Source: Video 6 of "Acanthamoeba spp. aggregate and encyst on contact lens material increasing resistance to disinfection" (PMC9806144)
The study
The authors place Acanthamoeba trophozoites (the motile form) of six strains on seven contact lens materials and film their behaviour over 72 h.

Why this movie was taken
It is the time-lapse for one strain, Acanthamoeba hatchetti ATCC PRA-115 (genotype T11). Eight labelled panels: lehfilcon A, comfilcon A, senofilcon A, samfilcon A, fanfilcon A, omafilcon A, etafilcon A and a no-lens control (polystyrene well). About 3,000 trophozoites were added per well in ¼ Ringer's solution, without nutrients. Brightfield images (4×, 2×2 stitched) were thresholded to binary: white = amoebae, single or touching; black = background. There is no stain. A slight wrinkle in the lens bottom can cause a ring pattern. One image every 3 min for 12 h, then 30 min of imaging at each of 24, 48 and 72 h, joined together, so time jumps after 12 h. Clock in the last panel; scale bar 2000 µm.

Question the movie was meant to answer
How are the amoebae distributed on each material over time, and does this differ between materials and from the no-lens control?

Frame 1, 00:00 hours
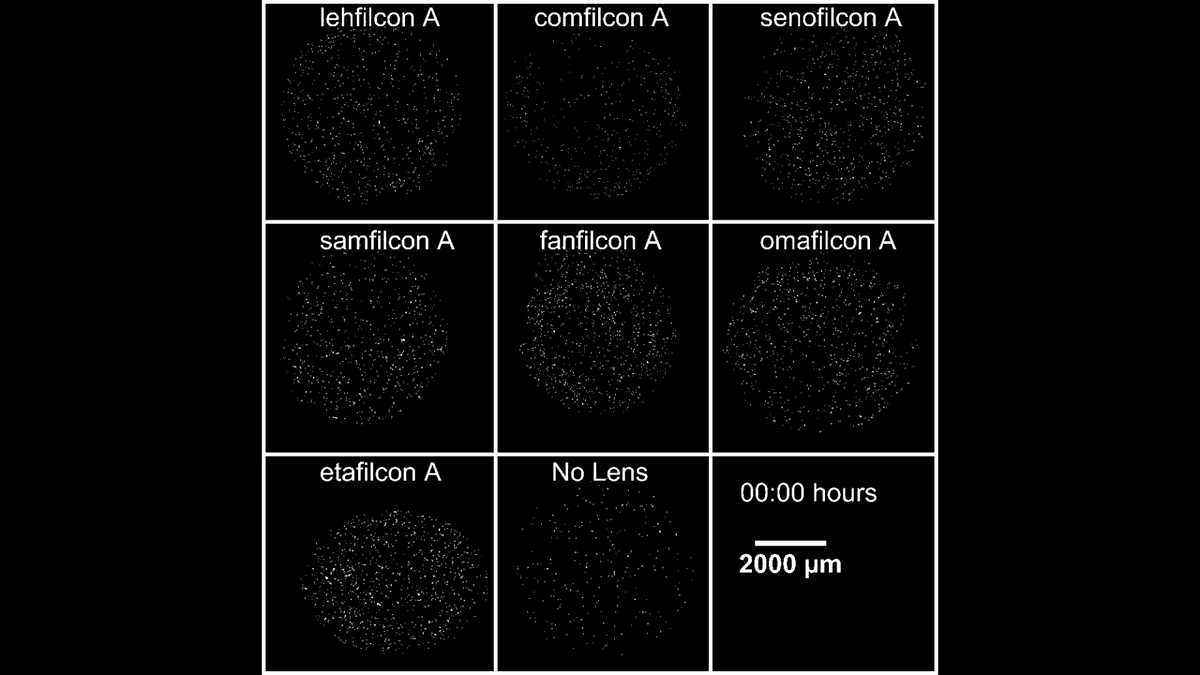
Acanthamoeba trophozoites are single-celled hunters that crawl by actin-driven extension of broad pseudopods and spiny acanthopodia, gripping the surface through adhesion proteins; in other work these include a mannose-binding protein that also recognises host cells and bacterial prey. Here they are in ¼ Ringer's with no food, so they can move and attach but have little to fuel growth, and prolonged starvation can push Acanthamoeba to encyst. The surfaces are five silicone hydrogels, two conventional hydrogels (omafilcon A and etafilcon A) and bare polystyrene. The experiment asks whether a material changes how the cells attach, wander and meet, and so whether they stay dispersed or gather into clusters.

At 00:00 the amoebae are dispersed on every surface, mostly as separate specks with only occasional touching pairs or small groups, such as those in samfilcon A and toward one side of etafilcon A. No organised aggregation has begun. Cells look densest on etafilcon A and fanfilcon A and sparser on comfilcon A and polystyrene. With similar inocula, this probably reflects settling, lens curvature or how many cells pass the threshold, rather than preference. The binary image cannot distinguish trophozoites from rounded cells or cysts, so distribution is the readout.

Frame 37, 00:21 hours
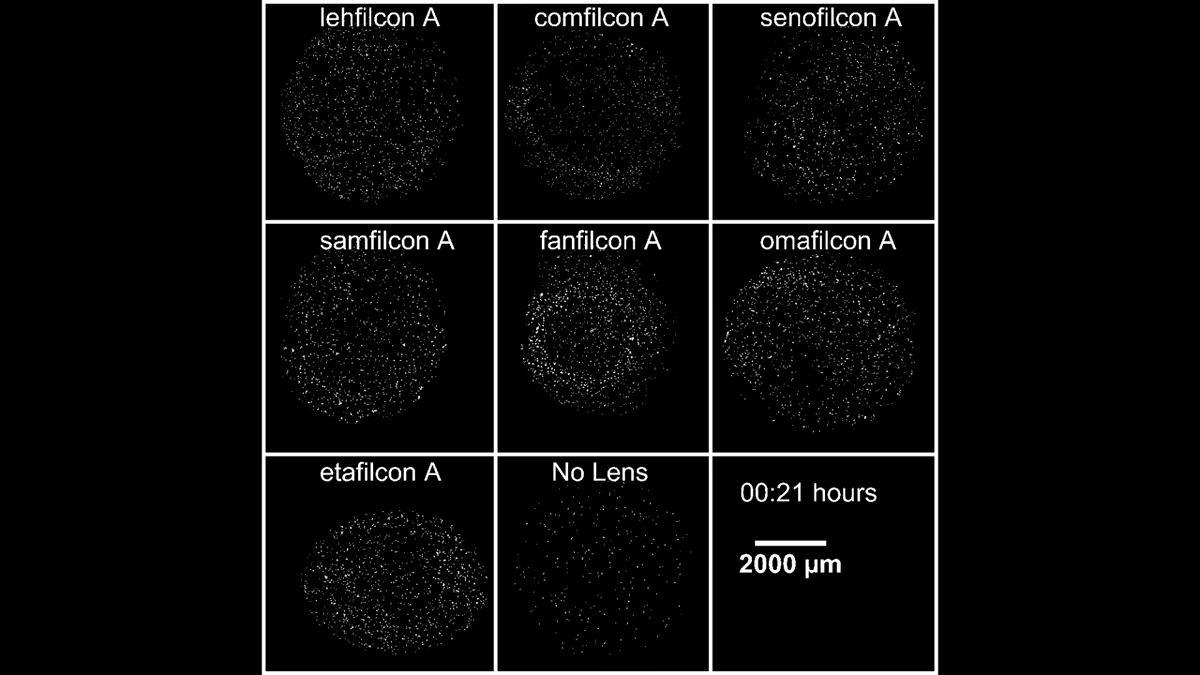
The amoebae are still settling and beginning to redistribute, and on some lenses they collect in bands rather than in discrete clusters. On fanfilcon A a faint arc appears within the first 6 to 9 minutes and sharpens into a ring by 00:21, with more touching cells along it and a less crowded interior. Cells also become denser near the edge of comfilcon A and along one side of omafilcon A. Such arcs fit a wrinkle or slope in the lens guiding settling cells, probably with some crawling, better than cells recruiting one another.

More cells become detectable on every lens, about twice as many on comfilcon A and half as many again on lehfilcon A, while the number on polystyrene hardly changes. Division cannot plausibly do this in 21 minutes without food, so late settling, spreading or focus is likelier; this supports the earlier caution about starting densities. The touching group on etafilcon A loosens, suggesting that early contacts need not hold. On polystyrene the cells stay sparse and dispersed, so there is no sign yet of general aggregation.

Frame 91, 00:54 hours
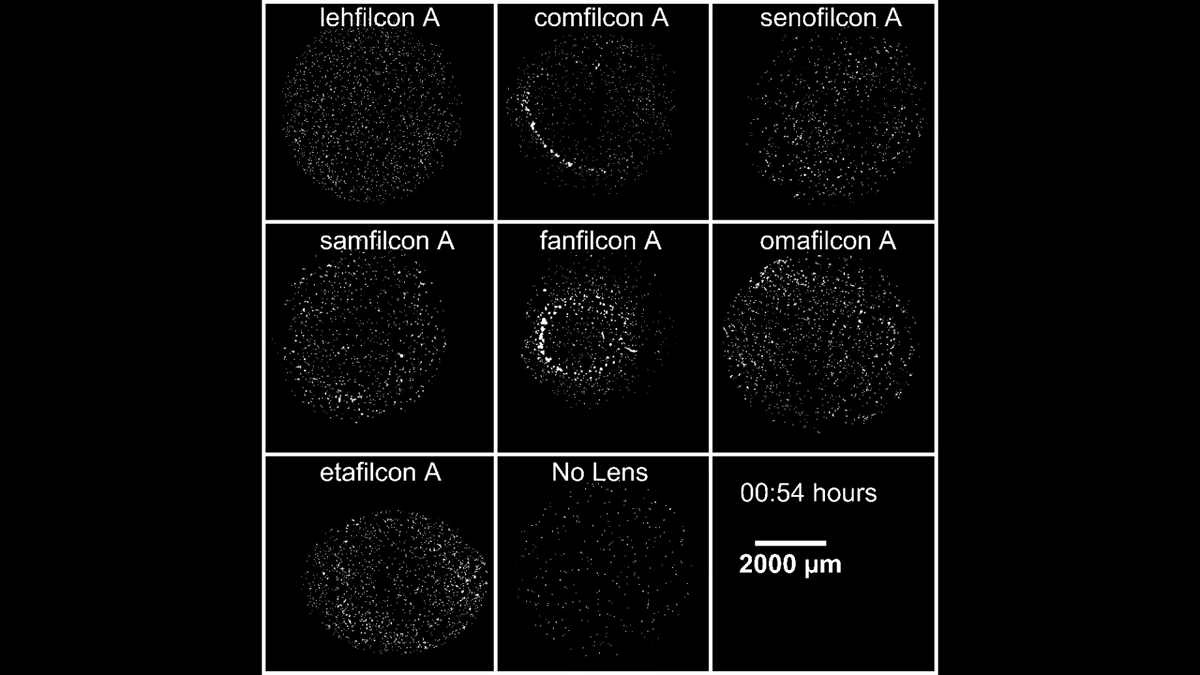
On fanfilcon A and comfilcon A, amoebae gathered in the bands are now joining into multicellular clumps. The broad fanfilcon A band narrows from about 00:27 and breaks into beads by 00:36 to 00:42, which grow into patches roughly 150 µm wide, the largest already touching in a chain about 450 µm long on one side of the ring. Comfilcon A follows later: its loose band, several hundred µm wide, thins to a line and then to a row of clumps up to about 150 µm by 00:54. These distances suit crawling, since trophozoites of other strains cover about 12 µm per minute (PMC8398851), though sliding down a slope could contribute.

A wrinkle or slope can explain where cells meet, but lasting, growing clumps suggest that they also adhere to one another, probably through surface adhesins. A thin line beside the fanfilcon A ring appears at about 00:33 and pivots slightly, so a loose fibre or strand of cells is likelier than a lens fold. On omafilcon A, an edge crowd at almost twice the lens's average density persists without compacting, so crowding alone does not guarantee clumping. Lehfilcon A and polystyrene cells remain dispersed.

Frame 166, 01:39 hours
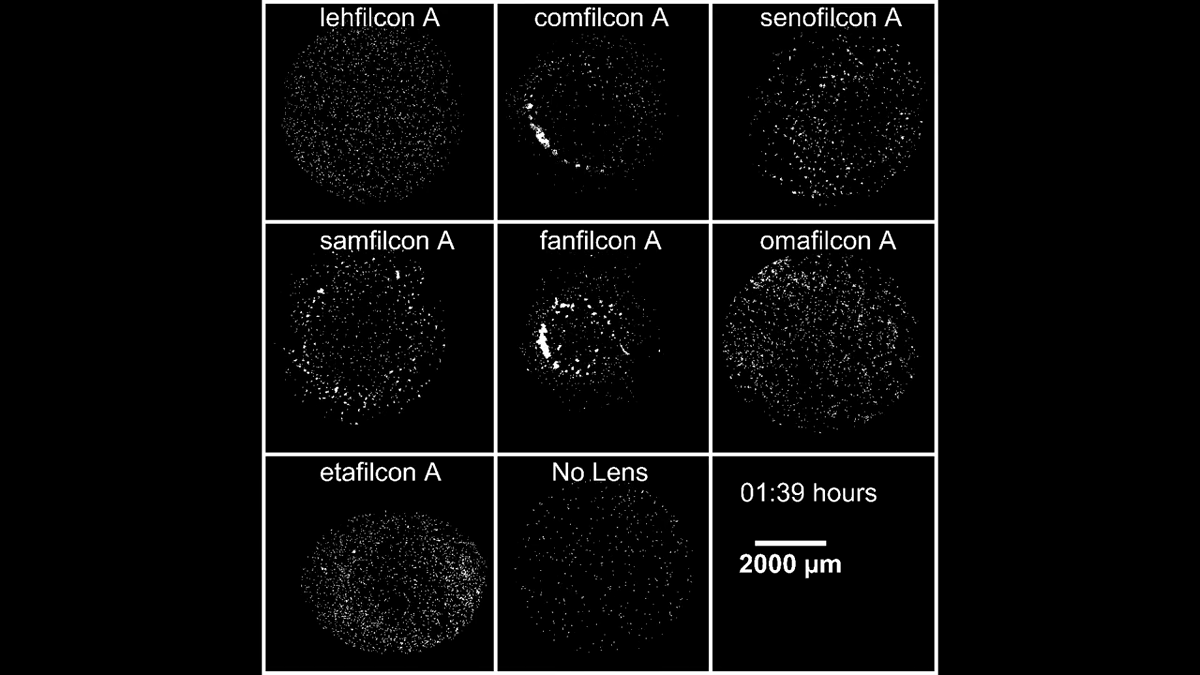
Clumping has moved from bands into consolidation: on fanfilcon A and comfilcon A, amoebae and small clumps are merging into larger aggregates. On fanfilcon A the beads fuse from about 01:15 into one elongated mass roughly 1 mm long, while fewer loose cells remain around it. On comfilcon A the clumps converge along the arc and join by about 01:30. Following the arc means lens shape probably still guides them; pseudopod-driven crawling, passive sliding and cell-cell adhesion could all contribute, but the binary image cannot separate them.

Samfilcon A now joins in, more weakly: small groups line its periphery and two larger clumps stand out by 01:39. Senofilcon A cells form only slightly coarser groups.

Etafilcon A stays crowded toward its sides yet finely dispersed, and omafilcon A's edge crowd also persists as loosely packed cells, again showing that density alone does not produce clumps. Lehfilcon A and polystyrene remain dispersed.

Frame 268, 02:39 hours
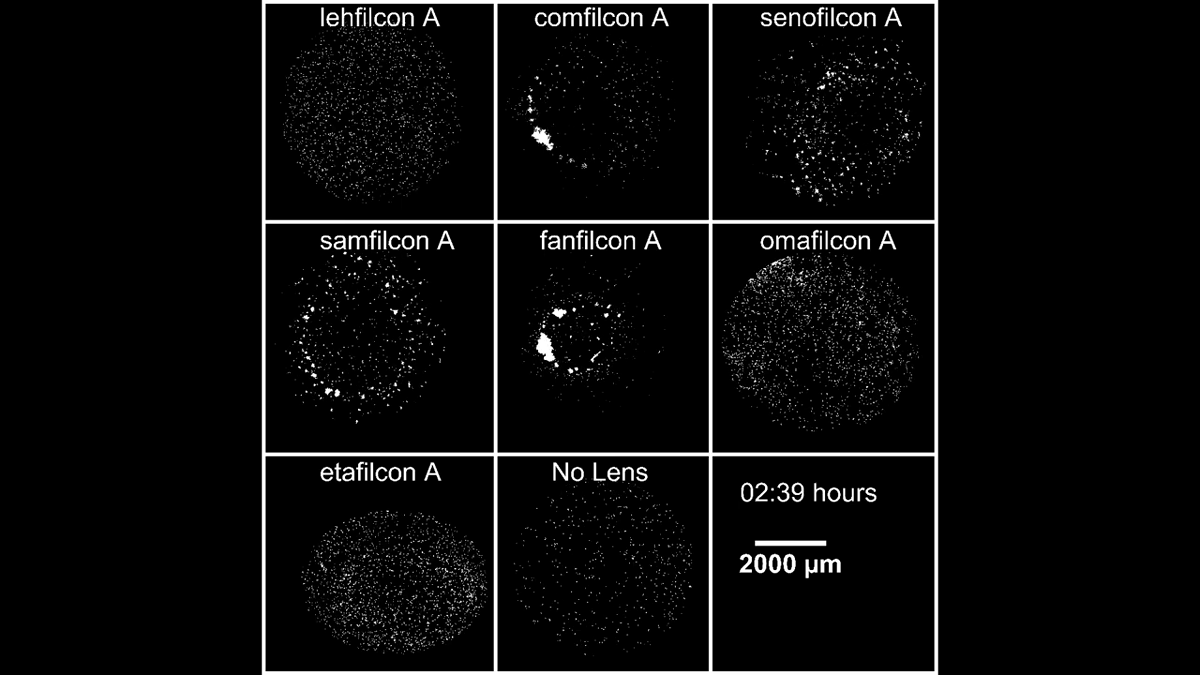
The clumped amoebae are now compacting as well as merging. On fanfilcon A the long mass shortens and thickens, and a row of small clumps beside it draws into a second patch. On comfilcon A the chain collapses into one mass about 600-700 µm long. Fewer beads remain along both arcs, so the masses are probably growing by recruitment. This rounding suggests that cells hold one another more strongly than they hold these lenses, although slope could also pack them.

Samfilcon A cells coarsen into fewer, larger clumps around the periphery. Senofilcon A cells begin gathering into a loose arc around a sparser area, obvious only by 02:27.

On etafilcon A the side crowds even out, which fits cells crawling apart at random, without lasting adhesion. Omafilcon A keeps a thin, dense edge, while lehfilcon A and polystyrene cells stay dispersed, although about a third more cells become detectable on polystyrene.

The strand on fanfilcon A drifts about 800 µm inward and turns, so it is not anchored to the lens; it could be a fibre or a chain of cells.

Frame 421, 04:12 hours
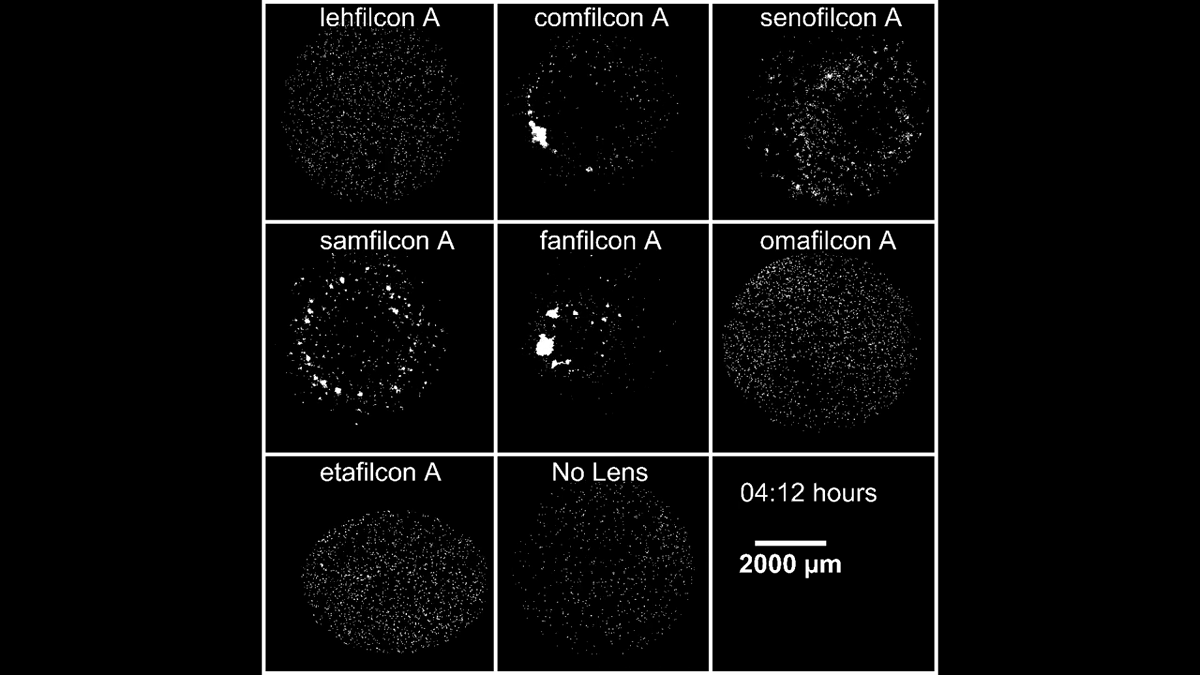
The amoebae are sorting into lasting aggregates on some lenses and reversible groupings on others. On fanfilcon A the main mass rounds up from about 800 to 600 µm long, and on comfilcon A beads along the arc feed into the mass, while a small separate clump gathers farther along. Samfilcon A clumps coarsen slowly around the periphery, with many cells still loose, so merging there probably stays local.

Senofilcon A does the opposite: many of its small clumps loosen into finer groups after about 03:30, even as the cells keep a broad arc around a sparser area. Its contacts are probably weaker, so shared location does not guarantee cohesion; a thresholding shift could exaggerate this. Omafilcon A's edge crowd also thins out, as expected of crawling cells that do not hold together. Etafilcon A, lehfilcon A and polystyrene cells remain dispersed.

The fanfilcon A strand bends, drifts back to the ring and meets small clumps by about 03:40. This favours a flexible fibre or cell strand, perhaps pulled by amoebae.

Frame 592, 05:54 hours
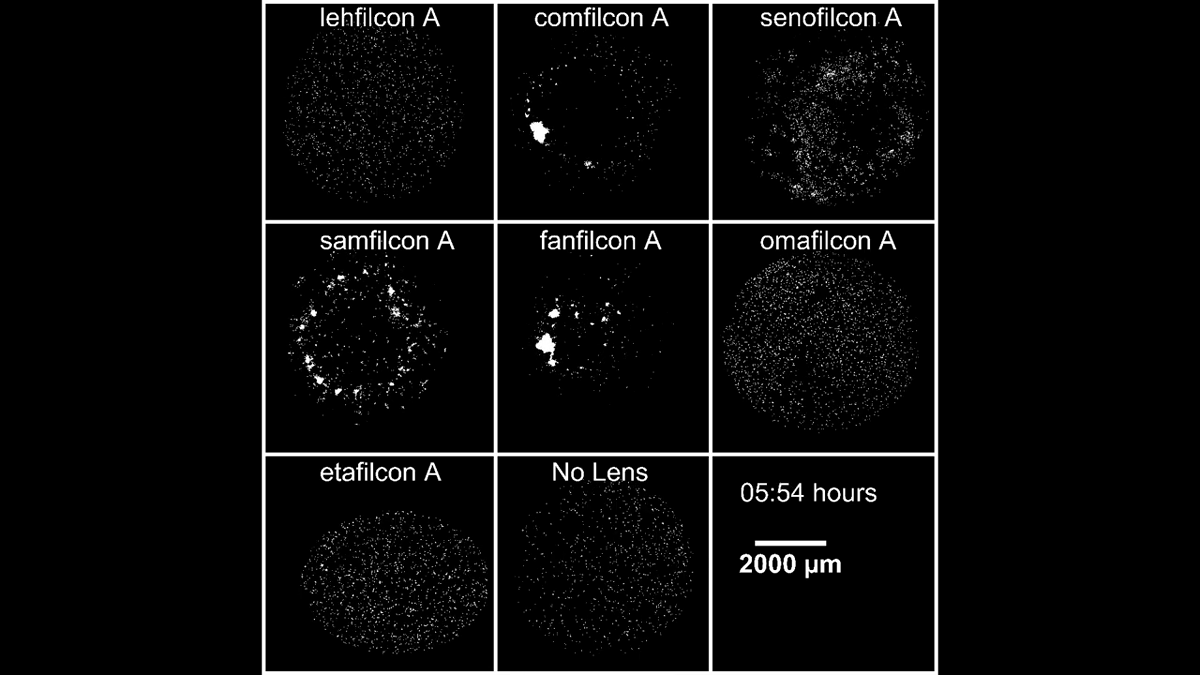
The amoebae now separate into three behaviours: cohesive masses, clumps in turnover and dispersed cells. On fanfilcon A the strand, now with a clump of cells at each end, swings round below the main mass and joins it by about 05:42, still attached at 05:54. Moving as a unit implies that its cells, or a fibre carrying them, are linked; crawling cells could be reeling it in, though drift could also bring it there. Comfilcon A's mass becomes more compact, but its small separate clump loosens before partly regathering, so small groups are probably less stable there.

Samfilcon A shows both outcomes: some peripheral clumps consolidate while a neighbouring one frays into specks, suggesting a balance between adhesion and crawling away. Senofilcon A's remaining clumps keep dissolving, yet its cells still outline the sparse area, so lens shape probably positions them without strong cohesion.

Omafilcon A's cells become more even, and etafilcon A, lehfilcon A and polystyrene cells stay dispersed, so six hours without food has not triggered general aggregation. Polystyrene now shows about three times its starting number of detectable cells, probably through settling or spreading, while lehfilcon A's has fallen by a fifth since 01:39. Polystyrene cells rearrange almost completely within minutes, omafilcon A cells much less, so staying apart does not mean staying still.

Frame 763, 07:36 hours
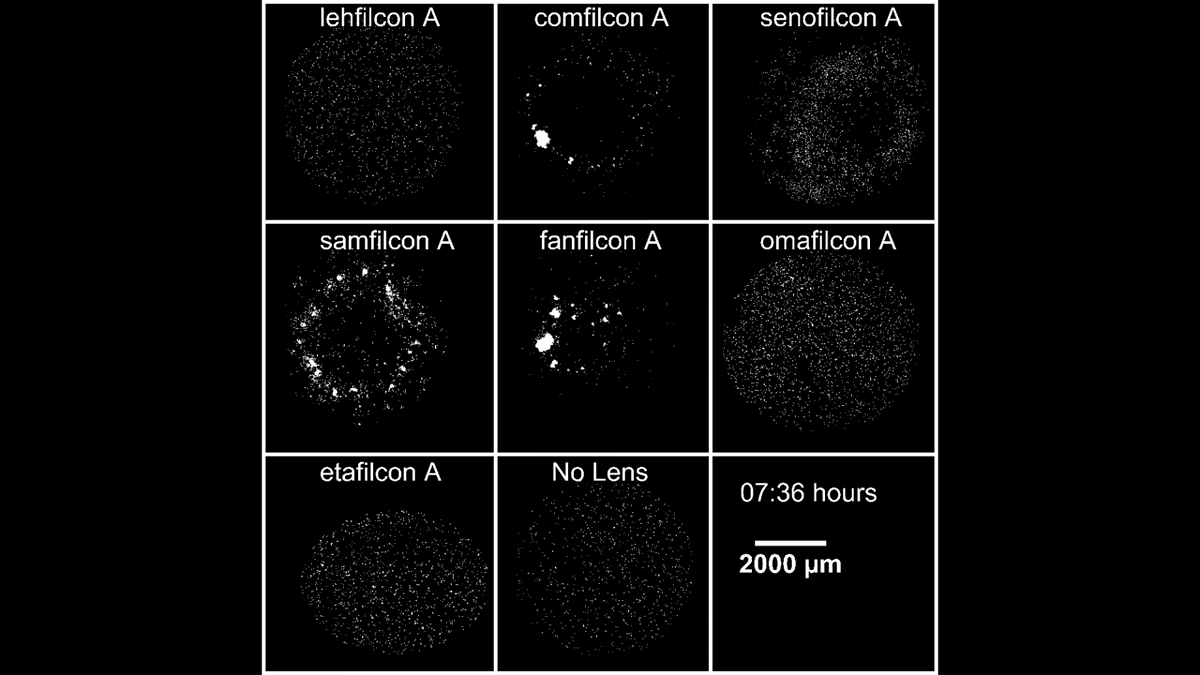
On samfilcon A and senofilcon A, amoebae are increasingly leaving their neighbours, while comfilcon A's groups still draw together. Senofilcon A's remaining clumps break into fine specks by about 06:45, yet the cells keep the broad ring, supporting weak cohesion on a shape that still positions them. On samfilcon A, one clump frays from about 06:27 into a cloud of separate cells and others gain loose halos, although compact clumps persist. Crawling probably now outweighs cell-cell adhesion there; a thresholding shift could add to the effect.

On comfilcon A, beads reach the main mass from one side while the separate clump approaches from the other, covering about 500 µm, fastest after 07:03 at roughly 10 µm per minute. That is close to the crawling speed of single trophozoites in other work (PMC8398851), so crawling or pulling through linked cells could explain it, but both could also slide toward a common low point.

On fanfilcon A, the strand lets go of the main mass by about 06:18 and its remnant draws into a clump roughly 250 µm away by 06:36, leaving a rounder mass, so the docking lasted only about half an hour. Cells on the other surfaces remain dispersed.

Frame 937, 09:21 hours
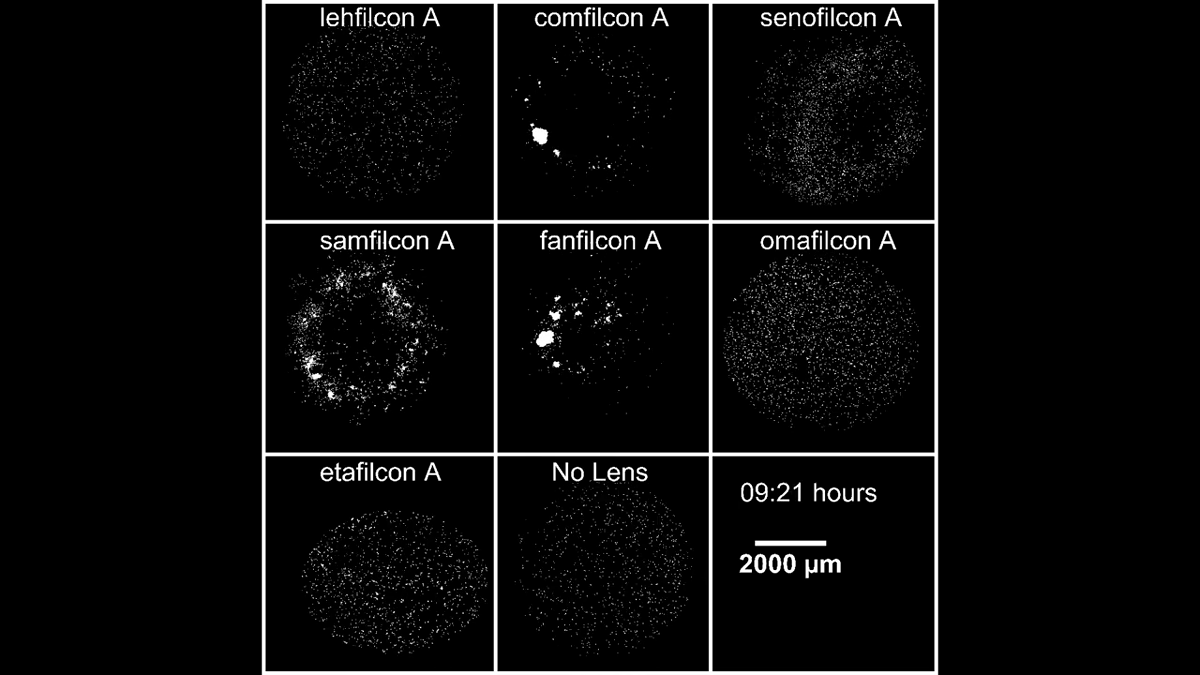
On samfilcon A, amoebae are now dispersing from most of their clumps, so crawling away is winning over cell-cell adhesion across much of the ring. The groups along one side fray first, by about 08:15, and two clumps at the upper edge follow between 08:27 and 09:21; compact clumps survive at the lower side, and one patch holds at the upper shoulder. The number of separate specks rises by about a quarter as these clumps loosen. The freed cells stay within a few hundred µm of their old clumps, as expected of slow, undirected crawling. This suggests that many cells are still motile trophozoites rather than cysts, though drift cannot be excluded. Senofilcon A cells also spread more finely, yet their sparse area persists.

Comfilcon A's separate clump moves about 450 µm toward the main mass, mostly before 08:27, then stalls without joining. That pause weakens simple sliding to a common low point; surface grip or a change in linked cells could explain it. Fanfilcon A's main mass holds together, though a few small clumps loosen. Cells on lehfilcon A, omafilcon A, etafilcon A and polystyrene remain dispersed.

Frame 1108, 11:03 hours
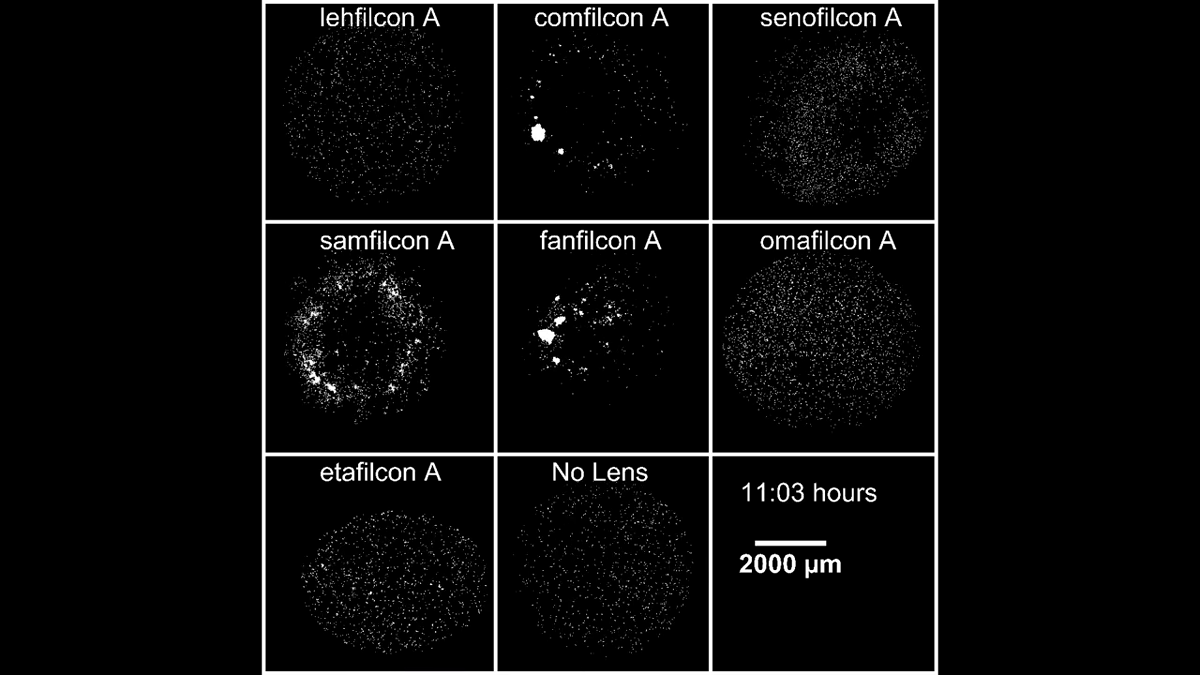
The aggregates are still being remodelled from within: cells keep leaving the samfilcon A clumps, while those on fanfilcon A and comfilcon A change shape without dissolving. On samfilcon A, amoebae along the upper ring spread into a broad haze by 10:45 to 11:03, but compact clumps survive at the lower side, so the balance between adhesion and crawling probably varies locally.

On fanfilcon A, the rounded main mass turns angular from about 09:36, while the clump above it lengthens and closes roughly 150 µm of the gap. Cell traction, perhaps through linking cells or a fibre, could explain both; smaller clumps across the arc loosen into specks.

Comfilcon A's main mass holds, but its neighbouring clump frays around 10:12 to 10:30, then recompacts slightly farther away. That retreat further weakens passive sliding and suggests these cells can still let go and regrip. Senofilcon A keeps its loose ring, and cells on the other surfaces remain dispersed.

